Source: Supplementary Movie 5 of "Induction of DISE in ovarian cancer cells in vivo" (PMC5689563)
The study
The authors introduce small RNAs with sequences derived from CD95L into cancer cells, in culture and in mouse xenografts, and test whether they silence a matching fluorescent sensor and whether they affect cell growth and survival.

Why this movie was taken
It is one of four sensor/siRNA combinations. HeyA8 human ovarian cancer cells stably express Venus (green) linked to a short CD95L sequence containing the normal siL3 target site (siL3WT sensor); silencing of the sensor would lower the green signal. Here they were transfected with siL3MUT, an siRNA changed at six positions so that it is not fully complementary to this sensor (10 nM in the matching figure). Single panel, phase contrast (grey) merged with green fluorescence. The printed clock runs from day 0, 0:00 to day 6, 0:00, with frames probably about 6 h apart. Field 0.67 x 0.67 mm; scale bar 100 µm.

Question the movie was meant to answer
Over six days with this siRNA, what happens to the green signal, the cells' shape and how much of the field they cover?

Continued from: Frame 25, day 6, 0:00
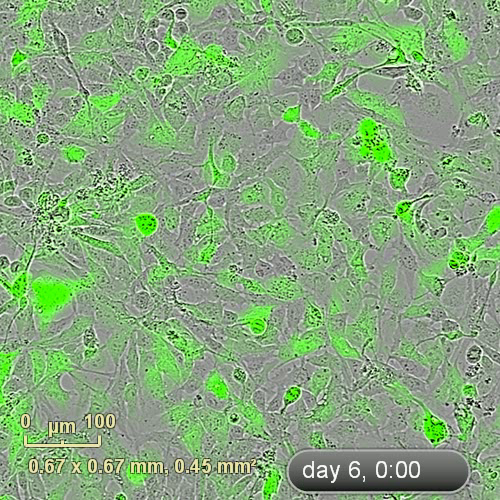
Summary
HeyA8 cells balance proliferation and migration against continuing death while making ever more Venus from a sensor transcript that siL3MUT should pair with poorly. RISC with a well-matched guide would cleave that transcript, and Venus would then fade by turnover and dilution. On day 0, sparse spindle and star-shaped cells vary widely in Venus; by 18:00 many fill with clear vacuoles, probably swollen endosomes from transfection, since every sensor/siRNA combination shows them. By day 1, 12:00 many survivors have cleared them, while others round up, fragment or lose Venus as they collapse, probably through membrane rupture. From day 2 survivors spread into aligned spindles and close the central gaps, helped by division: probable metaphases, anaphases or sister pairs appear on days 2, 3 and 5, though 6 h gaps hide most daughters. Coverage is about a fifth at the start, half at day 2, 6:00, nine-tenths at day 5, 0:00 and nearly complete at day 6, 0:00. Death and vacuolation continue in some cells. Total Venus rises roughly twentyfold, faster than coverage, so synthesis outruns turnover and dilution.

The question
Largely answered. Venus is not lost: after a flat first 12 h it rises to day 6, both in area and in brightness per covered area, so there is no strong, lasting silencing. Cells begin as sparse, separate spindles and stars, pass through vacuolated and elongated stages, and finish flatter and more polygonal in a nearly continuous layer, with some rounded, vacuolated or fragmenting cells. Days 0, 0:00; 2, 18:00; 3, 18:00; 5, 0:00 and 6, 0:00 show this progression. In the companion movies, siL3 halves the Venus of this same sensor line by 18 h and nearly abolishes it by day 3, leaving sparse, large cells. siL3MUT does the same to the Venus of its own mutated sensor, yet those cells reach near confluence. siL3 lets the mutated sensor brighten but holds coverage near 57%. Silencing thus follows sequence match, while growth loss follows siL3, in line with the reported lack of toxicity of siL3MUT (PMC5655136). These are single fields with no untransfected control, so partial silencing, mild slowing and the cause of the scattered deaths can't be judged.

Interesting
1. The intensely positive cell rounds at day 2, 0:00, respreads as one large cell and is followed to day 6 without a clear division. Between day 0 and day 2, 6:00 its spread area more than doubles and its Venus rises about fivefold. It may have failed cytokinesis and become polyploid, or simply be arrested. I am fairly confident of its identity, but not of the cause. A histone reporter with frames every 10 min would test this.

2. The vacuolated cell is probably the brightest rounded cell of day 0, respread. It carries clear compartments for about five days and stays Venus-positive as they move, enlarge and subdivide, before probably blebbing by day 6. Two nucleus-like areas on day 1 suggest it may be binucleate. This could be persistent endosomal swelling or macropinocytosis. I am confident of the vacuolation, but not of its origin. Dextran uptake, Rab and LAMP1 markers, and reagent-only controls would help.

3. Venus per covered area rises four- to fivefold by day 6. Display gain is an unlikely cause, because matched companions shown the same way stay dark. The mutated sensor with siL3 also brightens, in a culture that never fills, so crowding alone doesn't explain it. Recovery of expression after plating and transfection, loss of early partial silencing or selective survival could. I am confident of the rise, but not of its cause. Per-cell Venus and its mRNA should be measured against scrambled siRNA and untransfected, density-matched cells.

